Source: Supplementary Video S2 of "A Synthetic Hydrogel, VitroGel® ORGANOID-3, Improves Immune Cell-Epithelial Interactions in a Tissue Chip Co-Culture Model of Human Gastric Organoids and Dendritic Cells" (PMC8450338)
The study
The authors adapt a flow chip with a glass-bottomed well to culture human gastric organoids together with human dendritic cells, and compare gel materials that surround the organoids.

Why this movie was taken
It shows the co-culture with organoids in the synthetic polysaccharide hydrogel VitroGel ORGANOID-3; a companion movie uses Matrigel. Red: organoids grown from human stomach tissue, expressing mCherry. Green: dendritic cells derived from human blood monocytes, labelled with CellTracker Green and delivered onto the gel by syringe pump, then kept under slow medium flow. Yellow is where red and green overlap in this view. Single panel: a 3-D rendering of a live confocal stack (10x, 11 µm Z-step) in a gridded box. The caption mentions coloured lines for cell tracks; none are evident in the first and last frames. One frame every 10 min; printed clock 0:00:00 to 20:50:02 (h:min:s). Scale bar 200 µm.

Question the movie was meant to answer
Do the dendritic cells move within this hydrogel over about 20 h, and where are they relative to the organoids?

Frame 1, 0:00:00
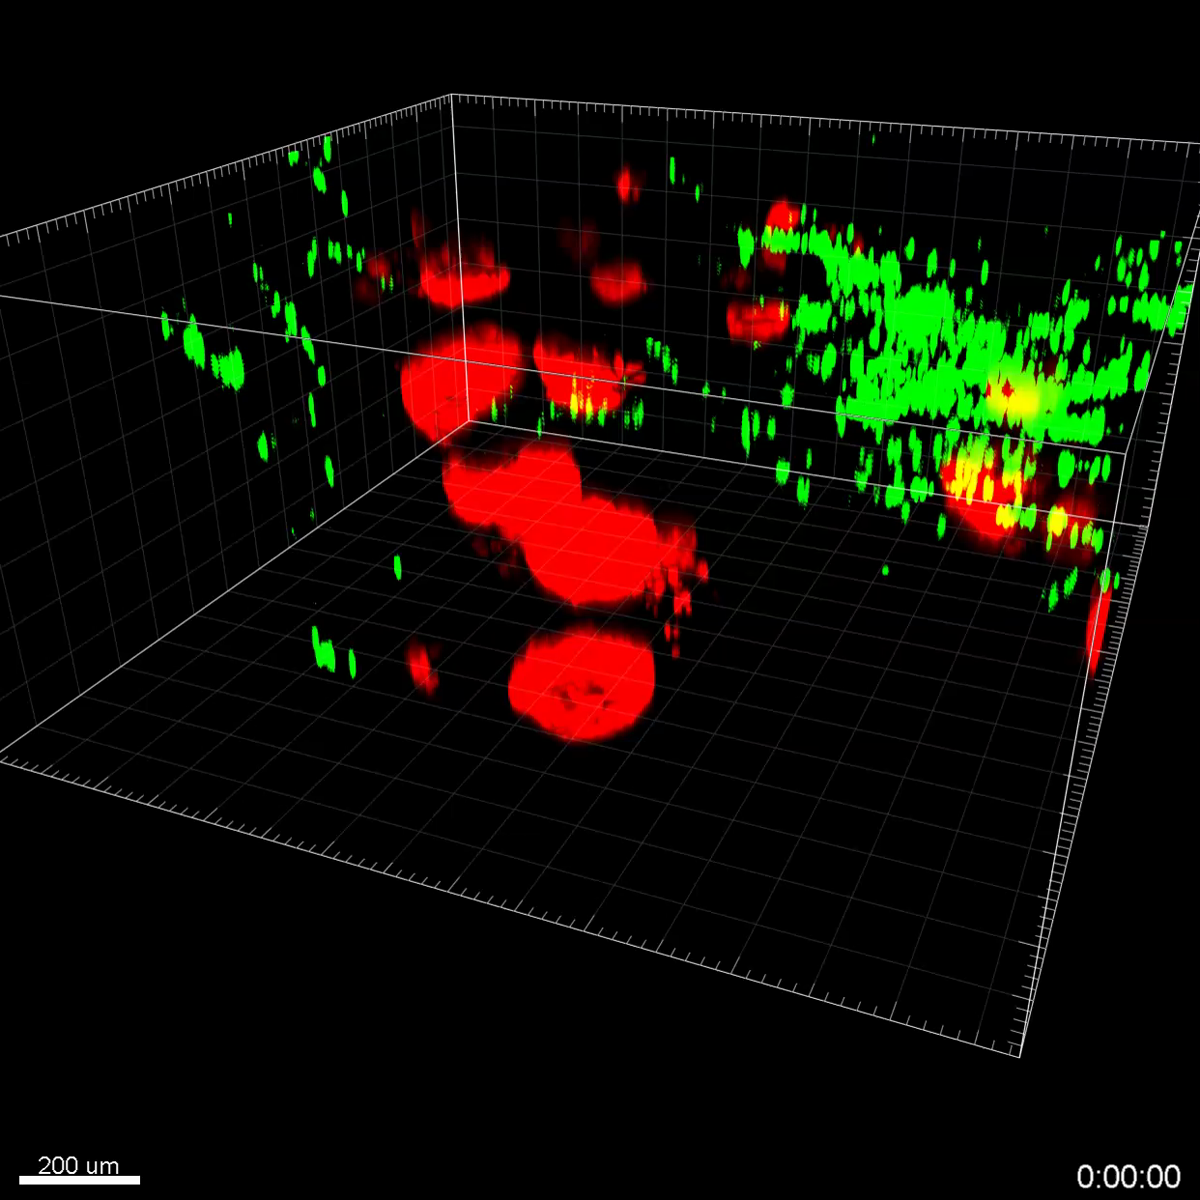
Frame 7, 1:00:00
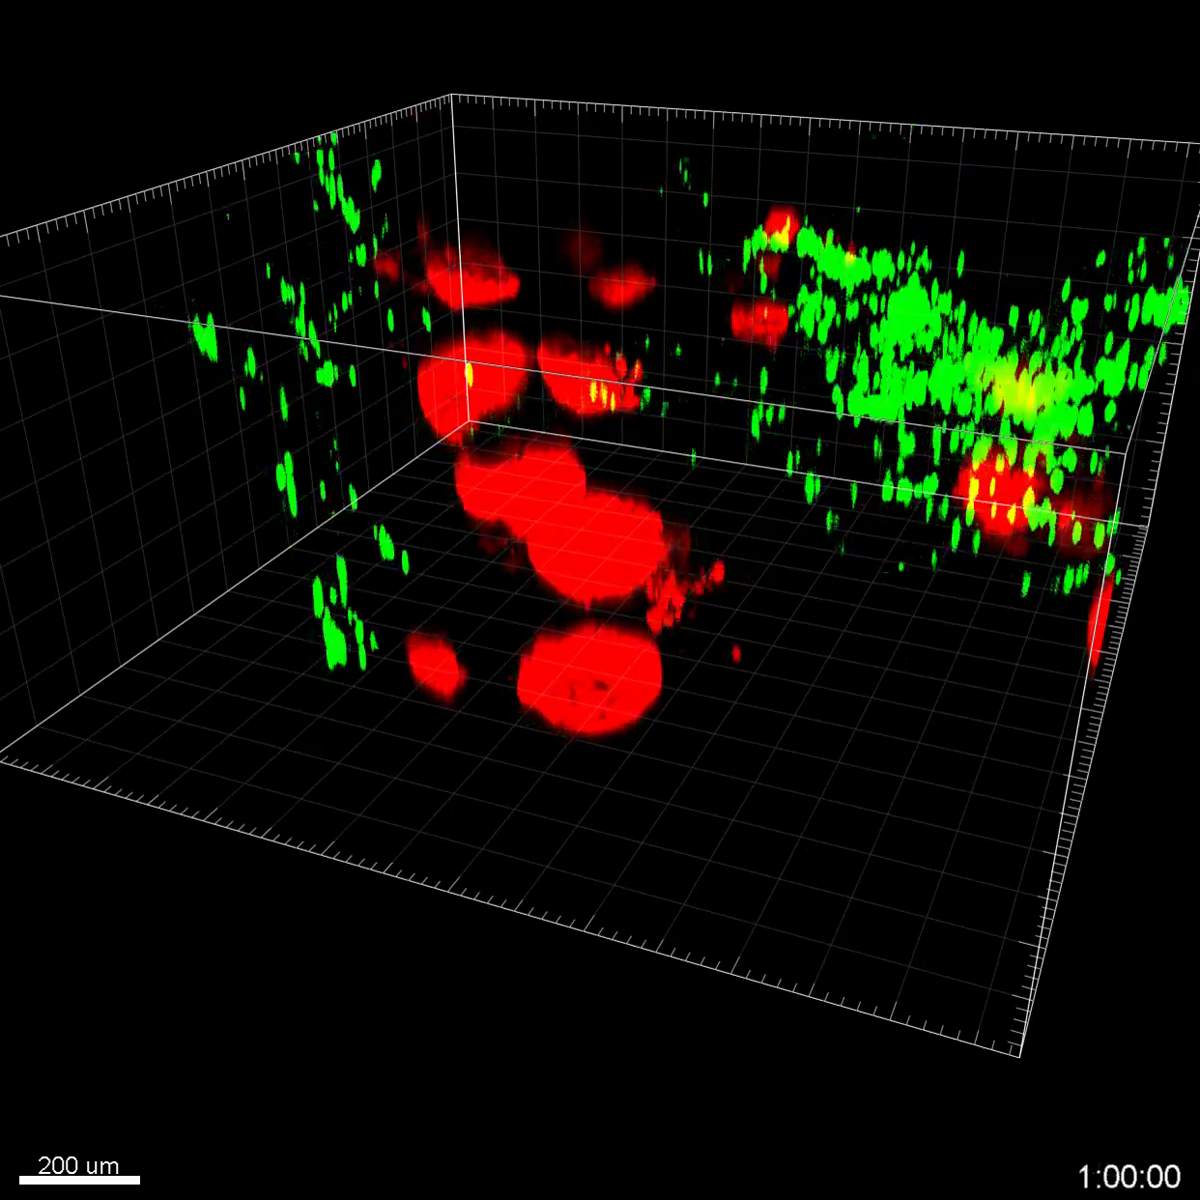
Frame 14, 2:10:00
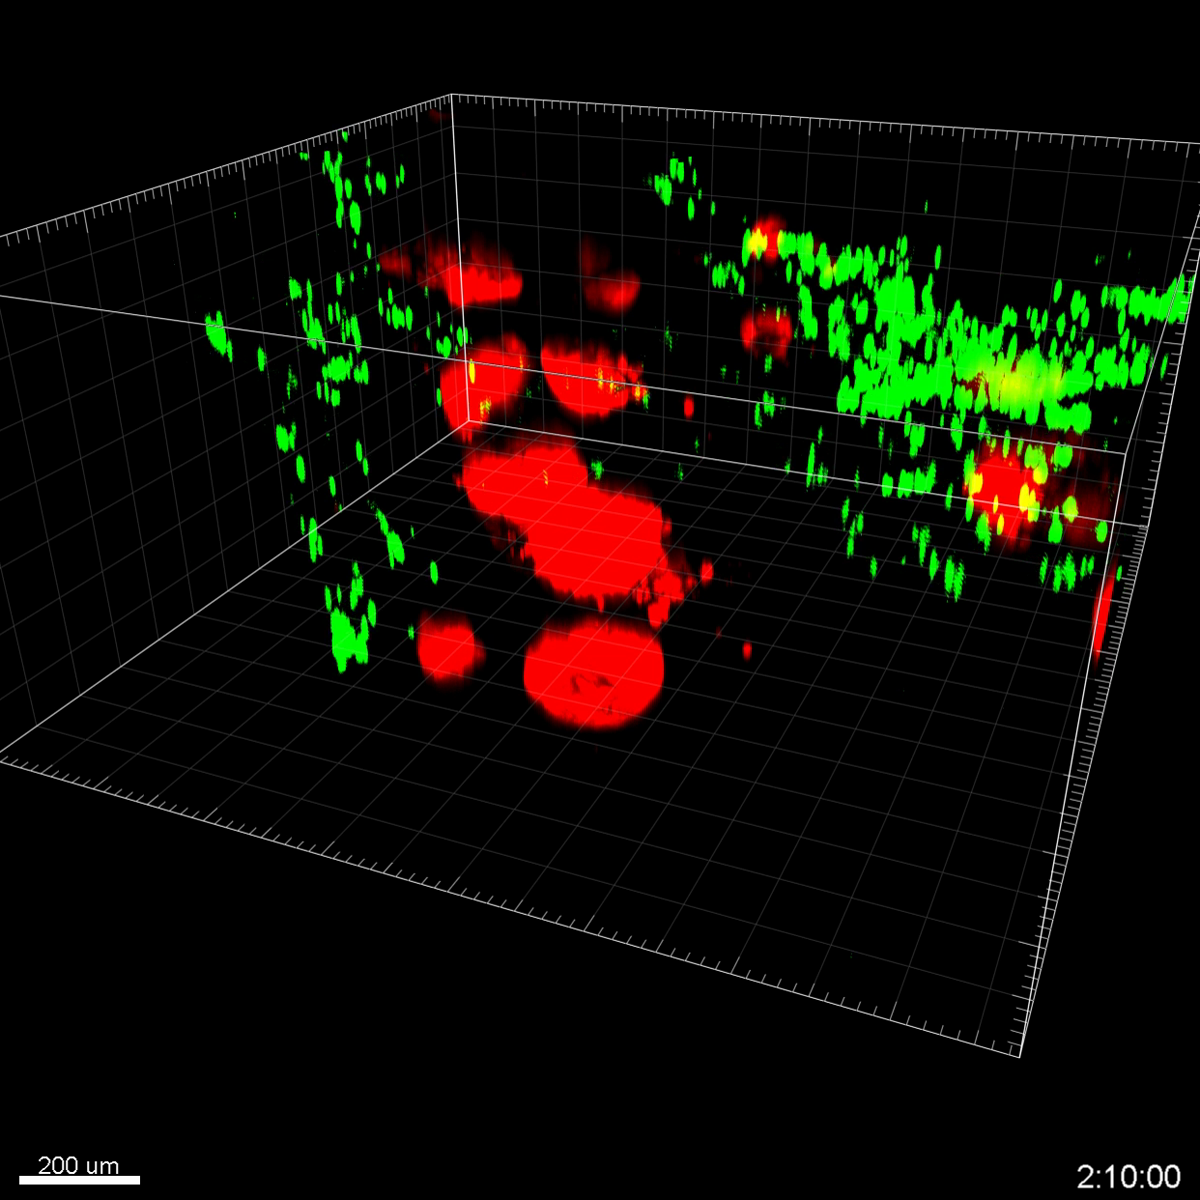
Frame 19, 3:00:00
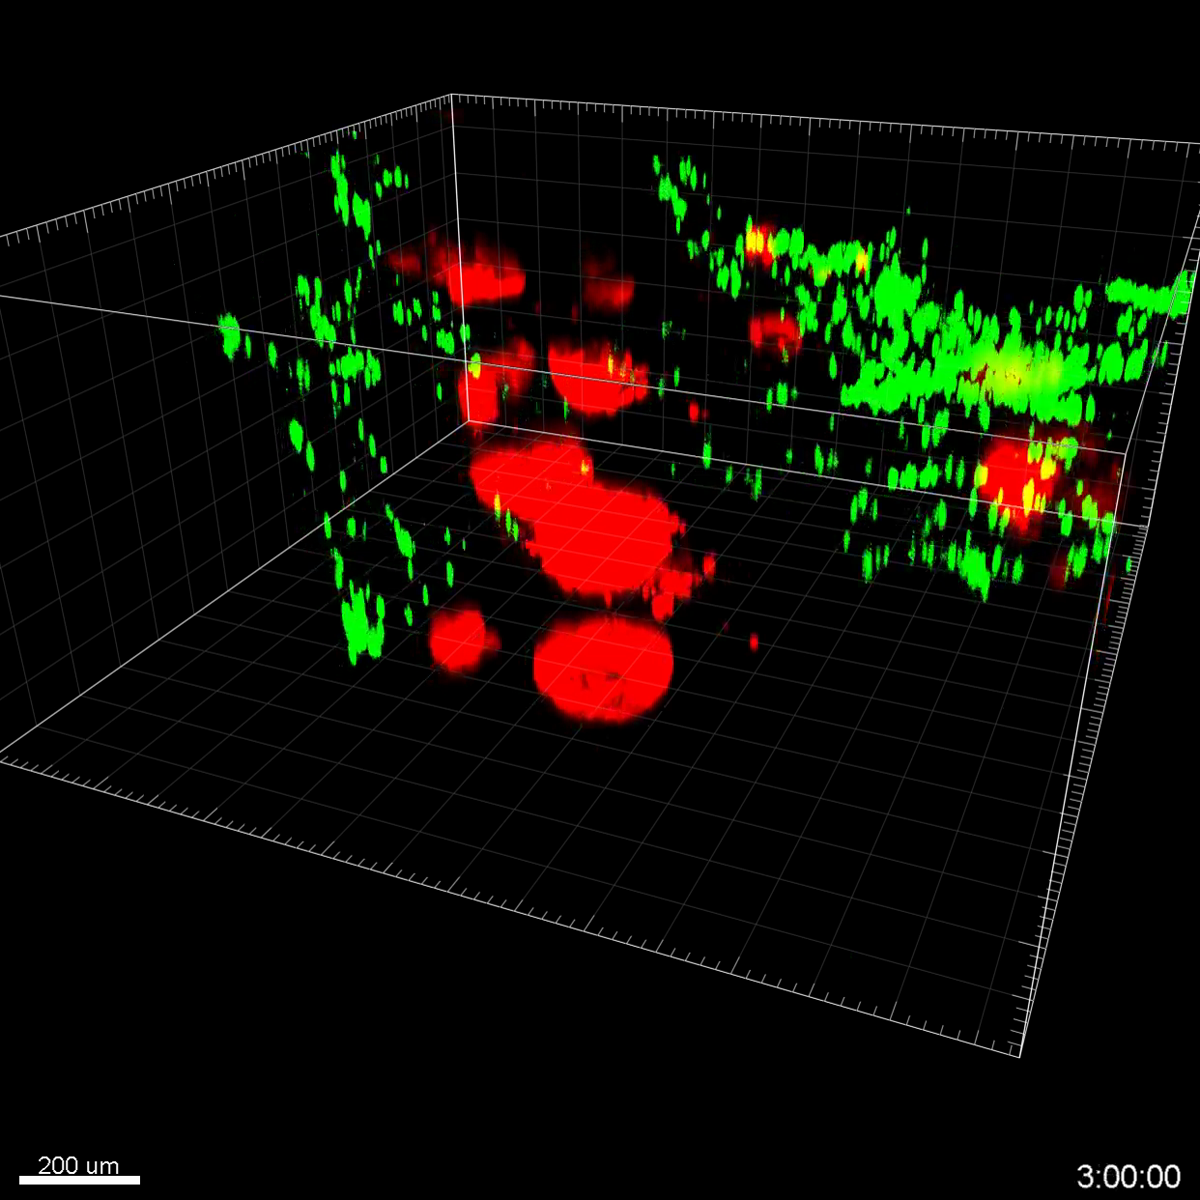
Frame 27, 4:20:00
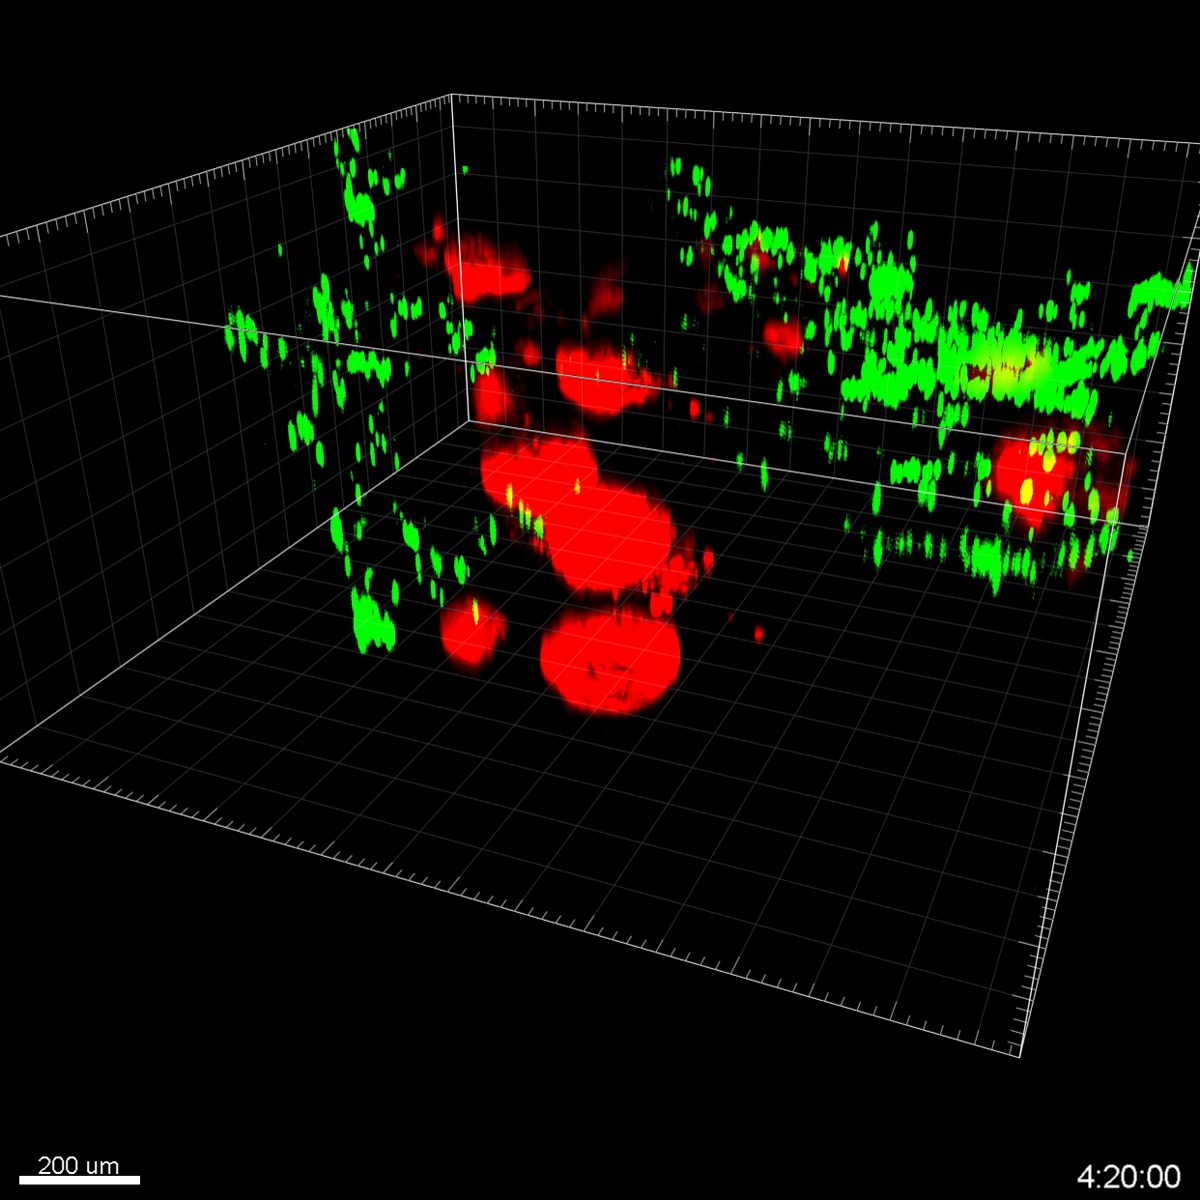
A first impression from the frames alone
A thick dendritic cloud resolves into thin layers, one aligned with the frayed organoid's underside. Seen: the crowd begins as a thick cloud. By about 11-17 h it is a narrow band, with a sparser second tier below it and a relatively empty gap between. Labelled cells between the crowd and the frayed organoid also line up by 17-20 h, roughly continuing toward that organoid's underside. Established: cells delivered onto a gel can collect at its surface or at internal interfaces. Inference: the layers may mark gel boundaries or a two-layer matrix where cells are trapped or crawl. Much of the 'migration' would then be movement along interfaces, which bears directly on the movie's question. Selective loss of cells above and below, by fading or depth drift, is an alternative.

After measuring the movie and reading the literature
Fading uncovers a band in the cell crowd
A thick crowd of immune cells beside stomach organoids shrinks on screen to a thin band, not by trackable cells gathering there but largely because dimmer labelled cells around a bright core, already present at the start, drop out of view.

The first reader saw a thick crowd of dendritic cells become thin layers, one pointing at the underside of a frayed organoid. What cannot be tested here comes first: there are no raw depth data, no marked gel surface and no fading control, so the cause stays open.

The thinning itself is real, in one crowd of one movie. After drift correction the crowd narrows from 125 to 43 px at half height by about 15 h. The gap and lower tier appear mostly within 4 h; the upper part wanes to 20 h.

But the band is not newly built. If only the brightest pixels of the first six frames are kept, the crowd is already 62 px wide, with band and lower-tier coverage equal to those at the end. So dimming below the display cut-off could produce most of the narrowing. Small cell images do shrink by half, and green declines in Matrigel too. Dimming alone still leaves the gap about nine times and the upper zone about five times too full, so some extra loss or departure of cells there is likely.

Do cells gather into the band? Of 183 usable tracks, 44 moved toward it and 68 away, the rest hardly at all; an imposed gathering of the needed size was detected. In the first 4 h the longer tracks leaned toward it, 17 against 8 of 31, but the speed trend was flat, and with shorter tracks it was 23 against 22 of 54. Merged cells, most of the early crowd, could not be followed.

Are these gel layers? Screen height is not depth. The camera looks down by about 18 degrees, so a thin band is a ridge or a tilted sheet. Figure 6B shows a dense upper sheet of tracks, and the band's line of sight runs along it. The Matrigel movie shows sloping sheets from its second frame. A sloping sheet near the gel surface is the natural inference; a two-layer gel has no direct support.

The line-up with the frayed organoid is probably a coincidence of view: matched to Figure 6B, that organoid lies near 0.29 of box height and the right part of the band at or above 0.44. The match uses hand-picked points, and a sloping surface joining them is possible.

The source paper shows layering in its track picture without discussing it, and states surface retention for Matrigel. Retention at a gel interface is known in another system (PMC6523693). What remains new is small: uneven loss around an early bright core. The practical caution is that fading and drift should be corrected before such movies are read as migration.

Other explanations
(a) Dimming and display cut-off alone, about 25%. For: threshold 250 on early frames gives 62 px and eroding early frames gives 44-65 px; blobs shrink; green also falls about 40% in Matrigel. Against: at matched band and tier values the gap and upper zone are still too full; erosion strong enough for 44 px drops the band to 0.36 and the tier to 0.00, unlike 0.61 and 0.13 observed. Dimming that differs with depth or between cells could close the remainder.
(b) True two-layer gel or inner boundary trapping cells, about 8%. For: persistent tier; Matrigel has several sheets. Against: Methods describe one gel; screen height is not depth; no boundary marked.
(c) Cells converging on an interface, about 4%. For: slight early toward-movement listed above. Against: 44 toward and 68 away overall, and the positive control.
(d) Drift out of the box as sole cause, about 3%. For: drift is real and a right-hand organoid reaches the box edge. Against: a gap inside the crowd empties while its neighbours stay.
Line-up with the frayed organoid: screen coincidence about 70%. If Figure 6B shows this field, one organoid match puts it near 0.29 of box height, while the band's right part must be at or above 0.44. Against: hand-picked points, and a sloping surface joining both is not excluded.

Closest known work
Nearest: PMC8450338 (source, opened): same cells, gel and movie; surface retention stated for Matrigel and an upper sheet visible in V-ORG-3 tracks. Left as new: only the measured uneven loss and the early bright core in one movie.
PMC6523693 (opened at passages): stem cells stay at a fibre-gel interface under loading or leave by up to 500 um; same idea of interface retention, different cells, built-in boundary.
PMC9905679 (opened at passages): human monocyte-derived dendritic cells gather at tumour organoid borders in collagen; cells mixed into the gel, so no surface sheet is tested.
PMC4320071 (opened, keywords gave no match): not informative.
PMC3338483 (abstract only): gel edge effects on glioma cells.

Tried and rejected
Screen rows as depth: rejected (camera fit: focal length 1449 px, box 1 : 1.003 : 0.483, horizon far above the image). Uniform random loss: rejected as sole cause. Net convergence of separable cells: not found, with positive control working also in the first 4 h. My earlier view that dimming plays a minor part: withdrawn after a check. Density-dependent survival: in V-ORG-3 retention was 0.35, 0.26, 0.19, 0.15, 0.22 from sparse to dense areas and in Matrigel 0.77 to 0.46-0.49, so dense areas do not simply last better. Unique depth of the band from Figure 6B: not obtained. View matching: rotation 0 cost 0.386 against 0.60-1.55 (early positions) and 0.531 against 0.67-0.81 (late), hand-picked points. A first drift script failed and was replaced.

